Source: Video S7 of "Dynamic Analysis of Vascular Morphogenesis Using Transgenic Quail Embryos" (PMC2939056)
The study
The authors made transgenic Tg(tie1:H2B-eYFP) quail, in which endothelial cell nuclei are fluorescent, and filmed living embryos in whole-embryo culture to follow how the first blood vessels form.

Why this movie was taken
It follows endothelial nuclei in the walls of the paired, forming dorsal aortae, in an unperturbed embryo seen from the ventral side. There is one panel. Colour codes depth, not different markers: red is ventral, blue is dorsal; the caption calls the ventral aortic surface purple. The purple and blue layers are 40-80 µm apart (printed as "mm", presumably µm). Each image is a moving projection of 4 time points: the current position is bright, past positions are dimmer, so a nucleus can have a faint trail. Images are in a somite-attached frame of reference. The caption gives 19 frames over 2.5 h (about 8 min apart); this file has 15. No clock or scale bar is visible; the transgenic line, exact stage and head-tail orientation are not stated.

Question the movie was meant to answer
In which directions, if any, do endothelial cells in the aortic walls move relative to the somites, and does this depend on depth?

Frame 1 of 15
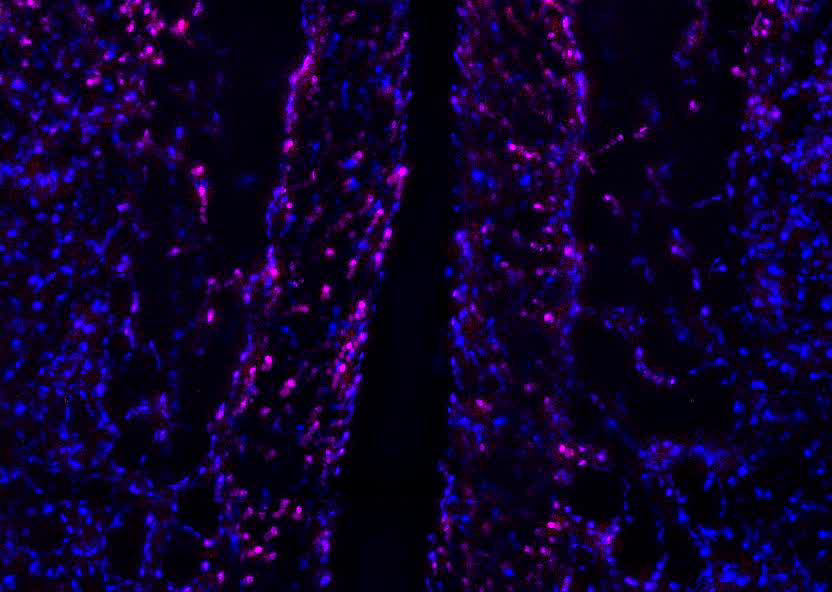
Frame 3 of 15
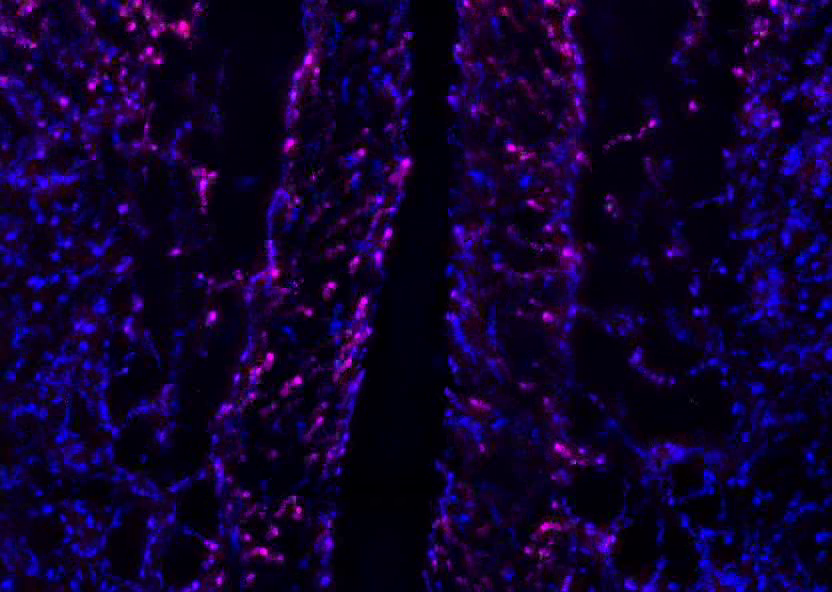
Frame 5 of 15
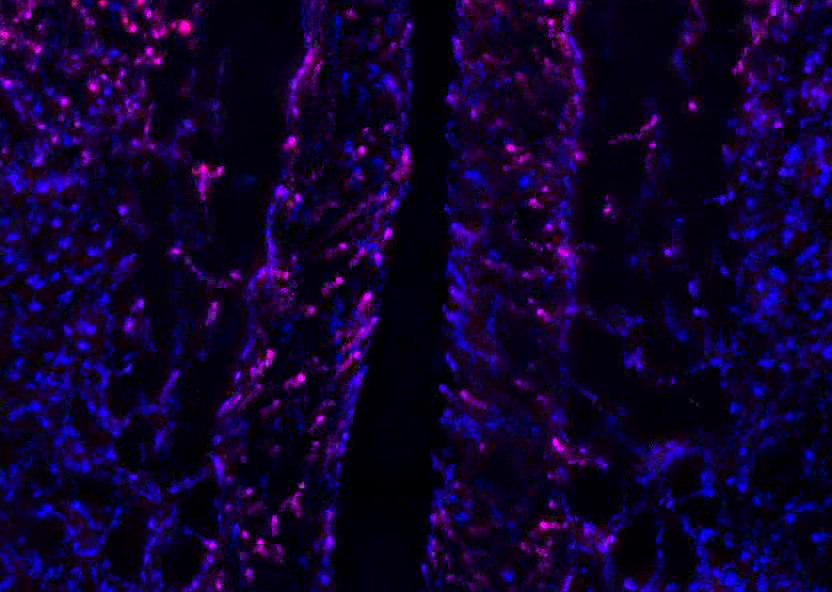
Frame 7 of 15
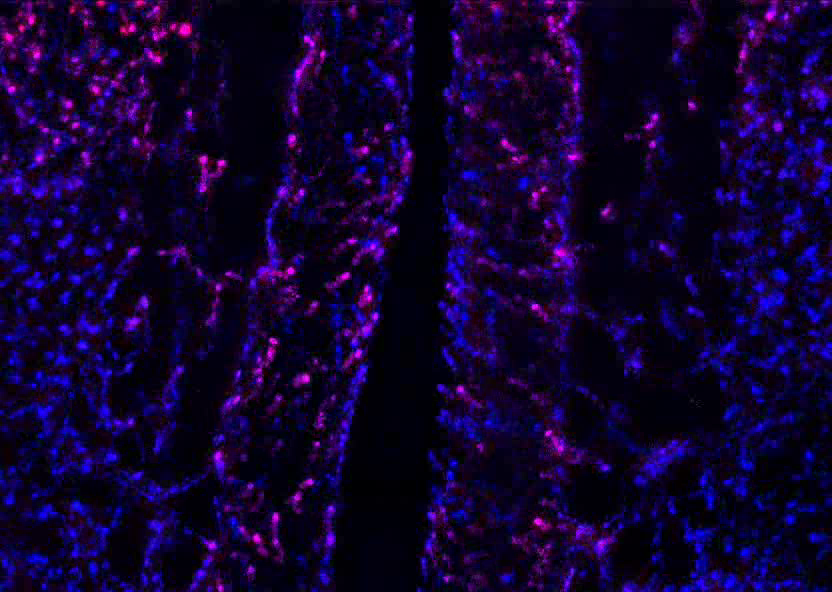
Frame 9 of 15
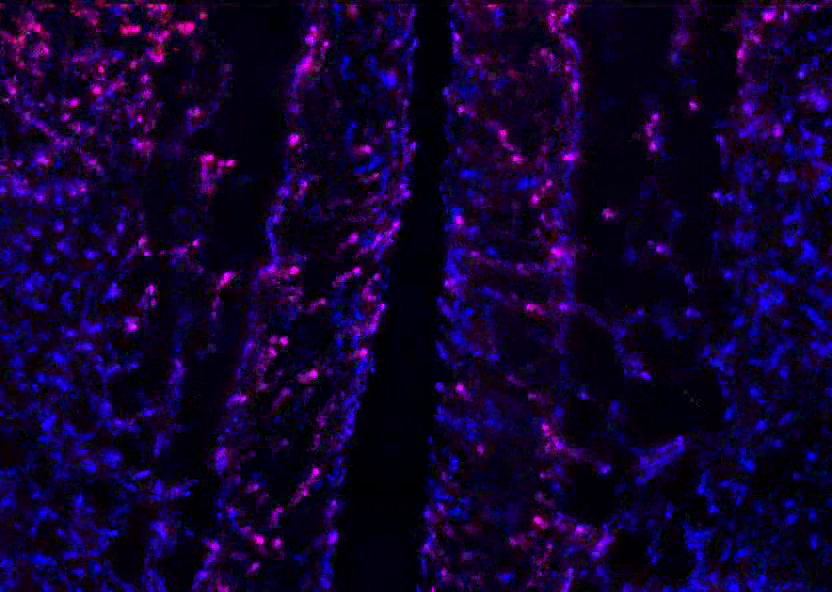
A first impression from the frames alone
The medial step depends on depth while the axial advance is shared. Seen in frames: ventral nuclei leave oblique, mirror-image trails toward the midline, whereas dorsal nuclei drift mainly along the vessel at a similar axial pace. My notes found the medial component rising from dorsal to ventral. Inference: the endothelial tube is sheared crosswise or its wall turns as it advances, so depth sets direction rather than switching movement on. This could reflect a medial cue on the ventral side, or underlying ventral tissue and matrix carrying the floor inward. The movie does not separate these.

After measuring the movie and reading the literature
Aorta floor moves inward more than its roof
In the forming quail aortae of this movie, most tracked cells in the belly-side wall slide toward the midline, on average several times faster than cells in the back-side wall, while both walls move headward at a broadly similar pace; the source paper already reports, tracks and draws this.

The test that would identify a cause cannot be run: no movie here labels endoderm, matrix or somites at each depth, and the z-stacks are not available. What follows is therefore about movement only, in one embryo with two aortae, checked in other movies of the same paper.

As quail aortae form, cells in the ventral wall head obliquely for the midline. Using colour as a depth proxy, 61 of 82 left and 54 of 77 right ventral tracks moved medially faster than 0.5 px/frame, against 11 of 60 left and 30 of 63 right dorsal tracks. The difference in mean medial speed is 1.15 left and 0.75 right, holds in each third of vessel width, and survives adjustment for position. It is not an on-off rule: right dorsal cells also drift medially.

Both walls move headward. Axial speeds do not differ clearly in this movie, although a weak left-sided trend favours dorsal cells (p=0.031), and in the authors' two-photon tracks dorsal cells are 16-31% faster. "Shared axial advance" should be read as similar, not equal.

The pattern is not a tracking product. Reversed time gives the same values and a synthetic movie is recovered. Shuffling frame order removes the mean difference, with 1 of 14 right-side shuffles as large as observed and 0 of 14 on the left. Two earlier nulls leaked real motion and were discarded. Roll or sideways drift would not be mirror-symmetric.

Video S8 agrees in 6 of 6 bins, though intervals overlap in the lowest two; S9 agrees on both sides; S10, the same data as S9, is noisier and only partly agrees.

The reader proposed shear or wall turning. Floor-over-roof shear is supported. Full rotation is not: lateral dorsal movers are few, 11 of 60 and 8 of 63. The authors' tracks show the floor's cells entering laterally and curving dorsally at the midline; I could not confirm that turn in S10. Medial cue versus passive carriage is untested.

The finding is the paper's own. The captions of S7 and S8 state it, the abstract and Results repeat it and add similar anterior movement, and Fig. 5 plots and draws it. All five figures were viewed. Literature searches returned nothing closer. Nothing new is left beyond an untested mechanism that the authors already raise.

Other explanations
1) Registration drift, embryo roll or tilt: these move both aortae the same way in the image, but the difference is mirror-symmetric and recurs in S8 and S9; under 5%. Depth-by-depth registration (the first reader's refutation test) cannot be run without the z-stacks. 2) Tracking artefact: reversed time, synthetic and shuffle controls argue against it; under 5%. 3) Position confound: persists in each width third and after adjustment; under 5%. 4) Full closed rotation with lateral return in the roof: dorsal cells moving laterally faster than 0.5 are 11/60 left and 8/63 right, no more than those moving medially (11/60 and 30/63). A left mid-width hint of -0.38 (n=16) is opposed by +0.28 on the right (n=13); S9 dorsal is 0.03 and 0.35 medial. About 5-10%. 5) Partial turning at the medial edge: the authors' tracked result; my S10 ventral dorsalward velocities do not confirm it (right innermost 0.25 [-0.09,0.57], left -0.03). 6) Medial cue versus 7) carriage by ventral tissue or matrix: not separable. Lateral nuclei also drift medially, 0.49 left and 0.28 right, compatible with carriage but they are endothelial too, and they drift tailward while the aortic cells go headward, so common carriage cannot explain the whole vector.

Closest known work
PMC2939056 (opened, the source): same finding in the same movie, plus 4D tracks; nothing is left as new beyond my px/frame counts. PMC7717972 (passages opened, review): somite-derived roof, splanchnic floor, and aortae moving to the midline; no depth-resolved velocities in the passages read. PMC7986287 (passages opened): live migration of cells forming mouse dorsal aortae; no floor-versus-roof comparison in the passages read. PMC10495111 and PMC3365023 (search abstracts only): somite-derived aortic endothelium in zebrafish, and embryonic matrix texture.

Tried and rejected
Lag histograms: trail beads pin the peaks near zero. Mirror and alternate-frame nulls: leaky, replaced by per-frame random shift and frame-order shuffle. Position confound: rejected. Dorsal lateral return as a sign of full rotation: not found consistently. My first wording, 'roof cells barely move inward': too strong, since 30 of 63 right dorsal tracks move medially faster than 0.5 px/frame. Literature searches: nothing closer than the source.

